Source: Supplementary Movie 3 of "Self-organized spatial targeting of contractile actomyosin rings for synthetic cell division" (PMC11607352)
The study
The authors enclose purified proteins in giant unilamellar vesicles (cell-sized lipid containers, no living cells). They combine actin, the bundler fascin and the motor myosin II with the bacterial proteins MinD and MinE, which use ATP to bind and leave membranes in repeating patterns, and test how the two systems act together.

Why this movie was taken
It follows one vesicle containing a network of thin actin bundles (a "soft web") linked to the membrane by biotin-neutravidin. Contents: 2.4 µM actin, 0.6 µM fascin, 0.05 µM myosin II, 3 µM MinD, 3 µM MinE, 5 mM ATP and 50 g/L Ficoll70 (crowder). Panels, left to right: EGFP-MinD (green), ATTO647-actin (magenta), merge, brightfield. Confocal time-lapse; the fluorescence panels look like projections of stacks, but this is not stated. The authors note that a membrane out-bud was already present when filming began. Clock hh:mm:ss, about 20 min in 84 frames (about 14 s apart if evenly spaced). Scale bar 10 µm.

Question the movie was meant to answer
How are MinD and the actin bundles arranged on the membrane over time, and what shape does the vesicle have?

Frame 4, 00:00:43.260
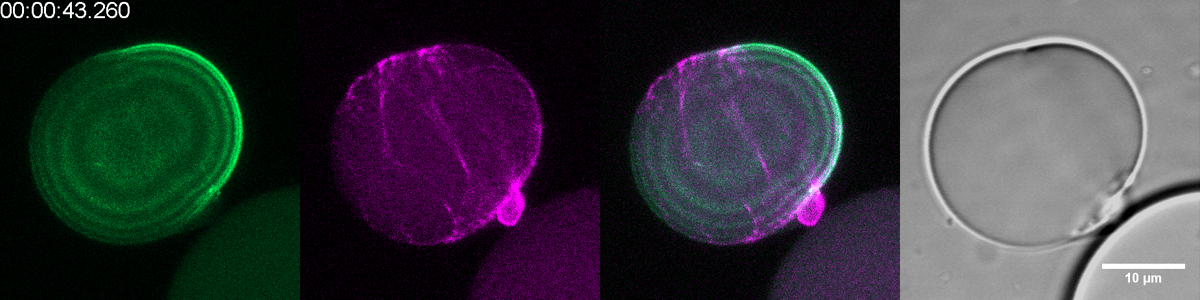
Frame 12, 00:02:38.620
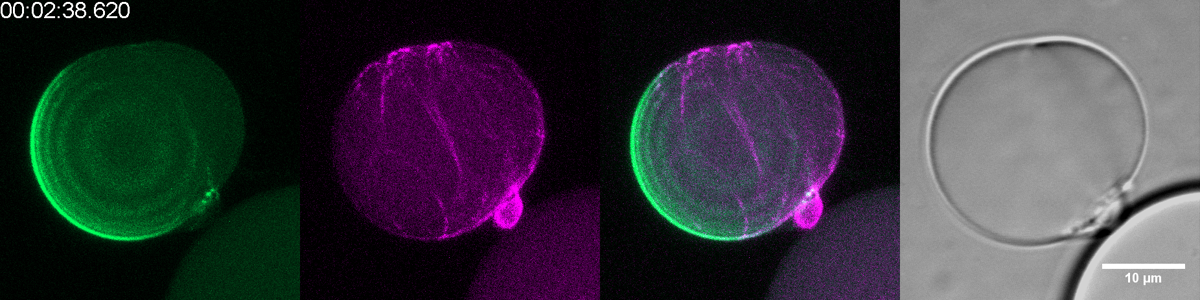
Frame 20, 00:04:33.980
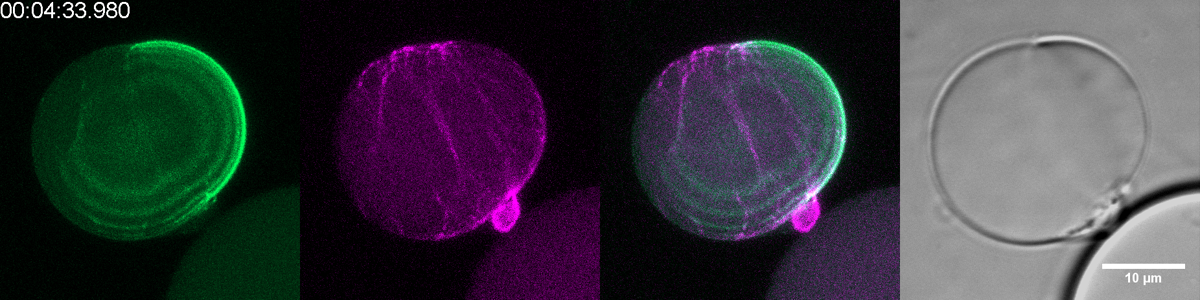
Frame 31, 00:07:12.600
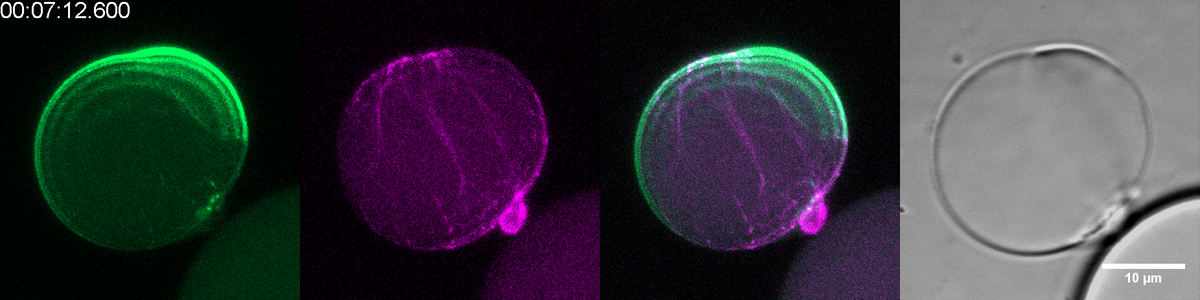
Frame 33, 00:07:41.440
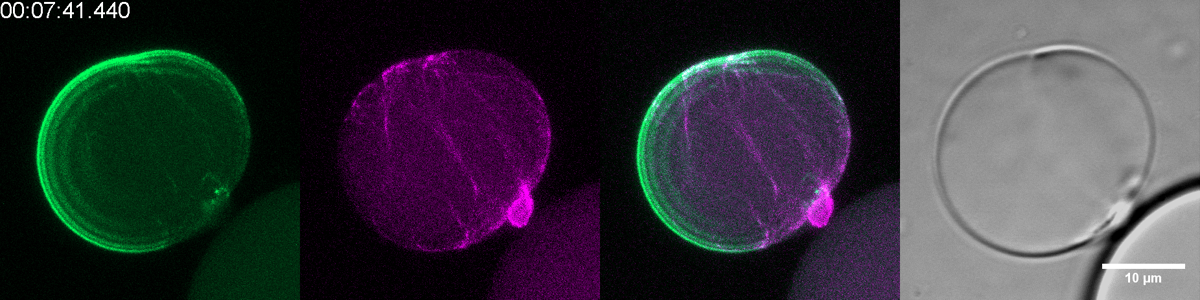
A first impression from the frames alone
Actin bundles become sharp MinD fences only after about 4 min, and MinD then empties one compartment at a time. Seen: at 0:58-3:22 MinD fades gradually across the face although the same bundles are already there. From 4:20 its edge lies on the left-hand bundle, at 5:03 it runs straight along the central bundle, and by 5:32-6:15 it lies on bundles nearer the bud. The trailing edge seems to step from bundle to bundle. Inference: the web's power to pin MinD may be acquired, for example if early Min passes gather lipid-anchored neutravidin and tethers along the bundles, or if a slower front is easier to pin. A fence that the pattern itself builds would be a form of memory. Main caution: brightfield contrast also changes over this period, so a focus shift could bring the bundle-bearing face into the stack only later.

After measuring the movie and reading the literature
Actin fences MinD earlier than first thought
In this one vesicle the bacterial protein MinD already stops in a straight line along an actin bundle at about 1.2-1.4 min, so the apparent start of fencing after four minutes came mostly from frames the first reader was not shown, and the paper itself already suggests that bundles act as barriers.

What could not be tested comes first: there are no single slices over time, no untethered bundles and no neutravidin label, so cause is inferred. Everything below concerns projections of one vesicle with two rightward MinD passes.

MinD shuttles between two sides of a membrane carrying a sparse web of tethered actin bundles. The first reader saw gradual MinD edges early and bundle-aligned edges from 4:20, and inferred that the web learns to hold MinD.

The spatial part is right. Around 5 min MinD ends on the central bundle with a step of 14-21 grey levels and a width of 2-3 pixels, then on the next bundle towards the bud. The compartments empty in order while the far one stays full.

The timing part is wrong for rightward passes. The overview skipped frames 6 and 7. At 1:12-1:26 MinD is cut off along the same central bundle. Compared with all other straight lines on the face, the bundle line ranks at percentile 100.0 and 99.9 in those frames, against 99.5-99.8 in frames 22-24 and 50.6 in an edge-free frame. Frame 7 is narrow, 1.0 pixel; frame 6 is wider than the later edges. The left bundle carries a step at 0:58 much like that at 4:34. The left and left-central compartments empty first in 2 of 2 passes; the next one empties in 1 of 2.

Some measurements go the other way. The early leftward edge is weak (frames 2-3, percentiles 87-94) and clearer in frames 17-18. Frame 8 is gradual with little change in imaged depth. The published single slice of this vesicle, at an unstated time, shows MinD fading gradually through upper-left actin patches. A modest strengthening is therefore not excluded. In frames 9-17 the test is poor: slice rings cross the bundle and drift with depth, or there is no MinD edge.

Other movies show MinD edges on bundles by eye in 3 of 4. Measured support is mixed: 5 of 5 fitted frames in Movie 5 but 1 of 6 in Movie 2, and a weak rotation test passes in 14 of 24 frames. None can test late onset.

The paper already says that bundles delimit membrane areas and may act as lateral barriers to Min fluxes, and plots MinD steps at actin peaks in another vesicle. Actin tethered in a similar way hinders lipids in some membranes, and MinDE moves lipid-anchored streptavidin. What remains is a small lead from two passes.

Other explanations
1) Fence acquired as MinD gathers neutravidin and tethers. For: leftward edge sharpens between frames 2-3 and 17-18; frame 6 is wider than 22-24; C is held and emptied only in pass 2. Against: frames 5-7. Neutravidin is not labelled. All-or-none onset at 4 min: 0.03; modest strengthening over passes: 0.1.
2) Imaged-depth drift softens the middle frames. For: rings and brightfield limb drift over frames 8-17; in frames 9-11 the slope follows slice rings. Against: frame 8 softens with little ring shift. Contributor, 0.6; single slices over time are not available.
3) A slower front is easier to pin. For: pass 2 dwells longer (D high from frame 21 to beyond 30). Against: pass 1 also pins. Front speed was not measured. 0.35 for the longer dwell.
4) No edge to test in frames 13-16: B and C are 45-54 and frame 14 bundle response is 0.8. Seen.
5) Bleed-through or MinD along the bundle. May add to the ridge on the left bundle in frames 18-20; cannot by itself give different plateaus on the two sides, as at the central bundle in frames 7 and 22-24.
6) Chance alignment with a slice ring. Against: central-bundle line ranks in the top 0.5% in 5 of 5 tested edge frames (6, 7, 22-24), against percentile 50.6 in frame 14. For the bud-side line, frames 7-10 remain ambiguous.

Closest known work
Nearest: PMC11607352 (source, opened): same system, with bundles as compartment borders and suggested diffusion barriers. Left as new here: only the timing and order of edges in this one movie.
PMC3957580 (opened passages): actin tethered by biotin-streptavidin; lipid diffusion restricted across single fibres in ternary membranes, no significant barrier in single-component ones. Same kind of tether; no Min proteins or fascin bundles.
PMC6158289 (opened passages): MinDE waves push lipid-anchored streptavidin into MinD minima, described as a moving diffusion barrier. Relevant to the tether-gathering idea, but MinD is the barrier and there is no actin.
PMC7986748 (opened): MinDE membrane deformation; nothing on actin barriers in the passages found.
PMC8050101 and PMC6117030: openings of abstracts only.

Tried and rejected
Straight-line fits were replaced by ridge-following fits with bootstrap. Steps below about 7 grey levels are not interpreted as edges, except as evidence of weakness in frame 2. Bud-side fits in frames 1-12 are unusable: actin ridge of 4-8 levels and a MinD ring crossing it. The rotation-null test is reported but not relied on: it ranks edge-free frame 9 at 1.00 and known frame 24 at 0.88, since rim rings dominate the gradient. My first draft called Movie 2 a repeat from frame 1; the line fits there are poor (R2 0.40-0.67 in frames 1, 3, 10 and 16), so that is withdrawn, although the rotation ranks for those four frames are 0.96-1.00. My first draft also said frame 7 proved equal sharpness in general; it is one frame. Literature searches gave no other Min-with-actin-fence paper, which is not proof of absence.

